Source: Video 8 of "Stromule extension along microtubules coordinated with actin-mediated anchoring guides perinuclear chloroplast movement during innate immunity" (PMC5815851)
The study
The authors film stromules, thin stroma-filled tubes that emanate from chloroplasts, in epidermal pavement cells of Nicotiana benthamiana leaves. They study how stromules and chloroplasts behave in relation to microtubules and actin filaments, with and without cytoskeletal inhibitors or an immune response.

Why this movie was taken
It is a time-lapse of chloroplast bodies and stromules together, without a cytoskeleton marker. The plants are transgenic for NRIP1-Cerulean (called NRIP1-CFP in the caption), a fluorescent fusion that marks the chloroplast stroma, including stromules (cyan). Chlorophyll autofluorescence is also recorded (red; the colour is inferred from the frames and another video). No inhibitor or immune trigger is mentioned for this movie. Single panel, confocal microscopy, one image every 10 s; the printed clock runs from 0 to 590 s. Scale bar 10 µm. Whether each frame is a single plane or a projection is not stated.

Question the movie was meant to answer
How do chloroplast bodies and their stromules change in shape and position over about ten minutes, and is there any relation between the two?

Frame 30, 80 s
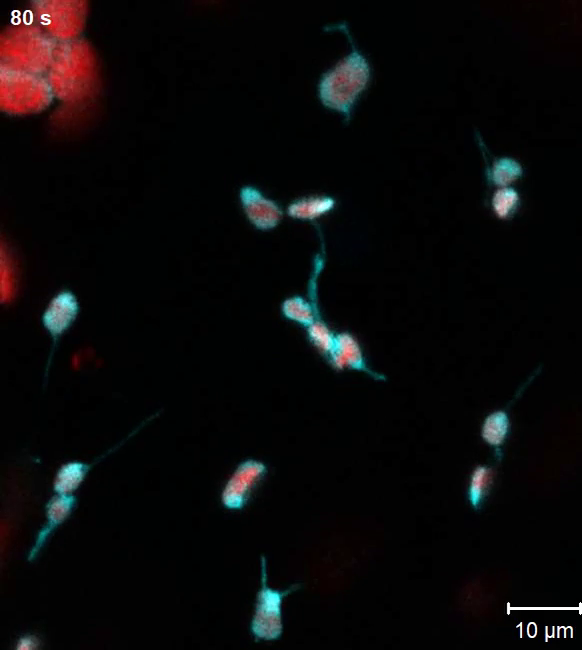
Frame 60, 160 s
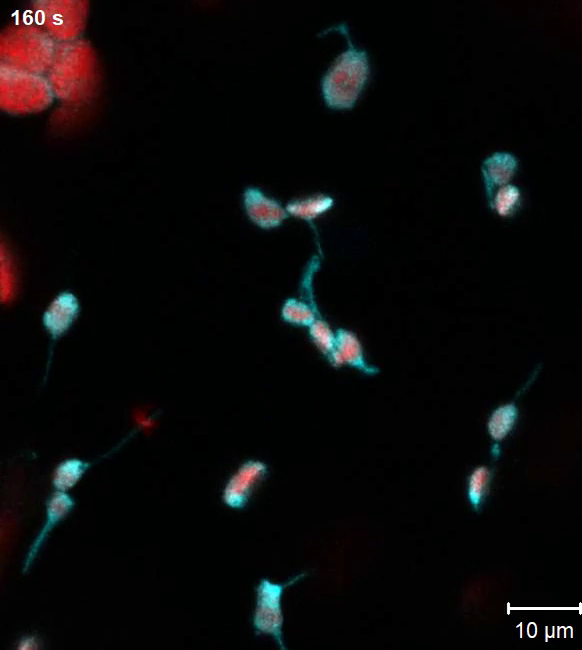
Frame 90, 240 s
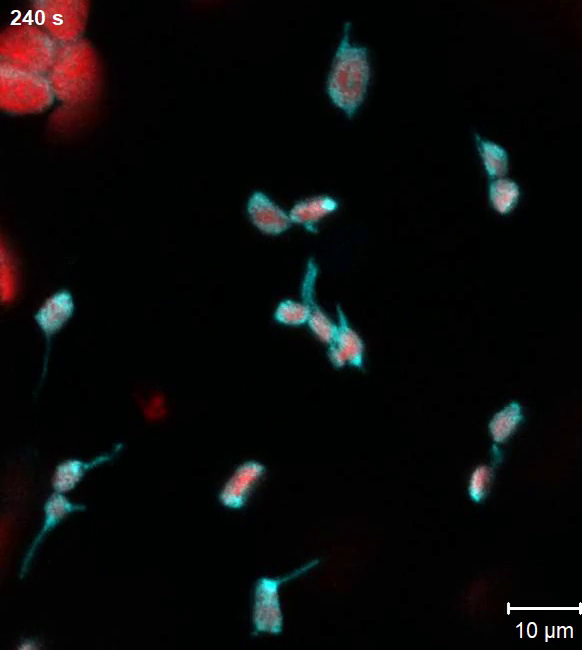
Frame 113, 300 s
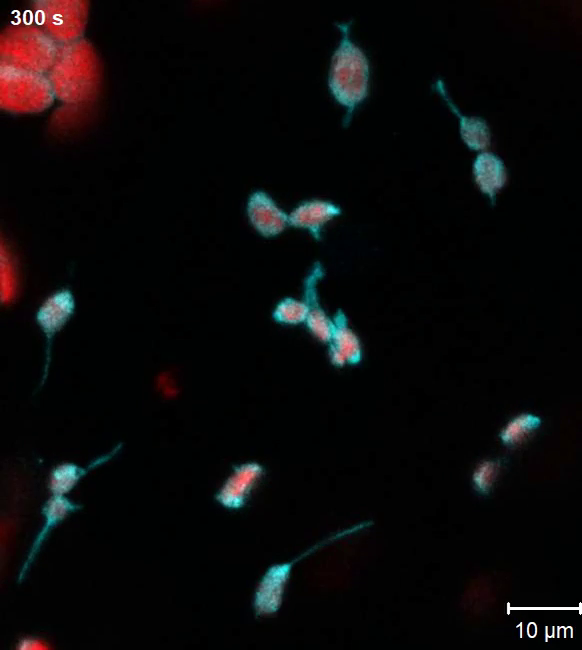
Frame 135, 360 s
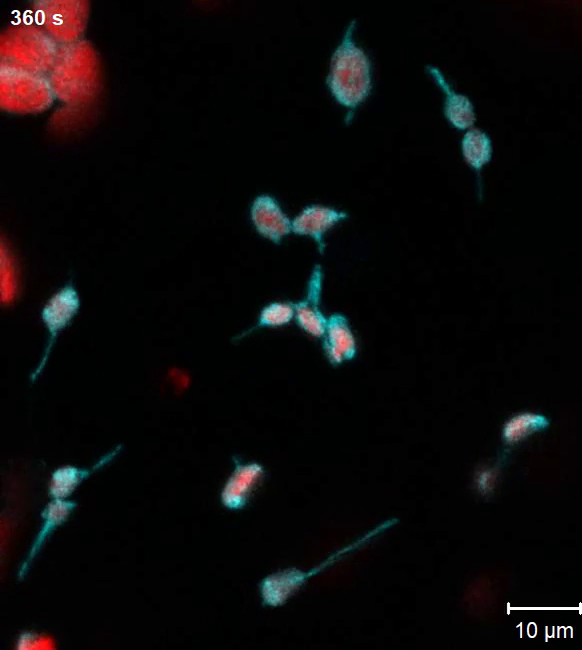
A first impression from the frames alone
Stromules may extend in two modes: a burst of several micrometres in about 10 s, and a slow, straight creep over minutes. Seen: the upper right stromule lengthens by roughly 9 µm between 240 and 260 s, mostly within one 10 s interval, and a second burst of about 7 µm comes near 400-410 s. The lowest chloroplast's tube instead goes from about 13 µm at 300 s to about 28 µm at 510 s, near 0.07 µm/s on average, along one nearly constant line. The rates differ by about an order of magnitude in one field. Established: actin-myosin transport in plant cells can reach micrometres per second, and stromules have been linked to both actin and microtubules. Inference: the burst may be motor or streaming driven and the creep guided along another filament. Ten-second sampling could hide bursts within the creep.

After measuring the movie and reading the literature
Sudden and smooth stromule extension: already reported
One chloroplast tube in this movie twice jumps outward by 6-7 micrometres within ten seconds, but the tube offered as the slow contrast advances in uneven steps, and the paper itself already counts sudden and smooth extension and tests both with cytoskeletal drugs.

Stromules are stroma-filled tubes that extend from chloroplasts. The first reader contrasted a jumping tube with a creeping one and suggested two mechanisms. What cannot be tested must come first: the movie has no cytoskeletal marker and one image per 10 s, so the cause of any step is untested here, and so is whether speeds form two groups.

The jumps are real but rare. Of six stromules with usable tracks, one shows steps of 5 µm or more, in 2 of its 59 intervals: about 6 µm at 250-260 s and 7 µm at 400-410 s, the same at three thresholds. No splice explains them.

The named creep is not smooth. The lowest tube gains 15.5 µm from 230 to 340 s, loses 2 µm by 390 s, gains 7.6 µm by 460 s and then stalls, with single steps reaching 3-4 µm. Peak against peak, the two tubes differ about two-fold; the ten-fold contrast came from a peak set against a long average. This partly meets the reader's own refutation criterion. A different tube, pointing down from the lower-left pair, does creep smoothly: 5 µm in 330 s with no step above 0.5 µm. So both behaviours occur in the field, one clear example each, with mixed cases between.

The paper has already done this for populations. Fig 5-figure supplement 1 illustrates and counts 'constant, smooth' and 'sudden, erratic' movement. Fig 7D reports fewer sudden and more constant extensions with cytochalasin D, and no significant change with oryzalin. Long new patches in Video 10 number 16-17 in DMSO, 11 in oryzalin, 0 in cytochalasin D, but that proxy uses one field per drug and includes body movement.

Evidence against 'burst means motor along actin': tips often lie off actin, extension along labelled actin was not seen, and cytochalasin D leaves stromule number unchanged. Actin dependence of sudden steps is therefore reported; travel along actin is not. Erickson et al., as cited by the source, proposed it and the source disputes it.

One lead was weakened by checking: a bead or fork precedes both bursts, as if a folded tube straightened, but two other beads in the same tube were followed by bending or shortening.

Verdict: bursts confirmed in one stromule, smooth creep not confirmed where named, and the classification and drug test are in the source paper.

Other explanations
1. One broad step distribution with pauses, not two modes (about 0.5; compatible with the above). For: the lowest tube's own steps run from about -3 to +4 µm/10 s. Against: one tube never exceeds 0.5 µm per step for 330 s. Undecided.
2. Part of a jump is unfolding, tilt into focus or motion during the scan (about 0.4 as contributor, under 0.1 as the whole). For: bead or fork before 2 of 2 bursts, doubled outlines. Against: the bead also appears at 310 s and 480 s and is followed by bending or shortening, so only 2 of 4 beads precede a burst; the long tube persists and the body follows it.
3. ER reshaping or streaming drags the tube (about 0.2). For: published tandem stromule-ER behaviour. No ER marker here; untestable.
4. Internal force (about 0.05): raised as a possibility in the paper; untestable here.
5. Dropped or spliced frames (under 0.02). Against: regular clock and image changes.

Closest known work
PMC5815851 (opened; source), the nearest: same two classes, sampling and species, with drug tests. Left as new: only the 6-7 µm steps of one stromule.
Erickson et al., XopL paper, Plant J 2018 (reference; probably the source's 'Erickson 2017b'; not opened, known only through PMC5815851): slow extension and anchoring on microtubules, rapid extension on actin, essentially the first reader's inference.
PMC10726010 (opened, passages): tandem ER-stromule behaviour; no two modes in the passages read.
PMC12608775 (opened, passages): review; faster extension without CHUP1.
PMC4739594 (opened, passages): stromules in vitro.
PMC4719081 (opened, passages): plastid review; nothing on two speeds in the passages read.

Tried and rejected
Tip picker for the lowest tube failed once the tube was faint. The first kymograph of that tube was captured by a neighbouring chloroplast, so its low-tube values before 460 s are void; redone with the neighbour masked. The method recovers the visible upper-right bursts. Five more stromules tracked: the 'left_down' track is rejected, because its three +5-6 µm steps after 410 s come from the tube bending out of the strip and being lost and found; 'right_up' has two +3.6 µm steps at 40-60 s that follow loss of a dim tip and are not counted as bursts. Bead-predicts-burst: weakened by its own check. Bimodality test not attempted, too few events. Video 1 speeds too noisy.

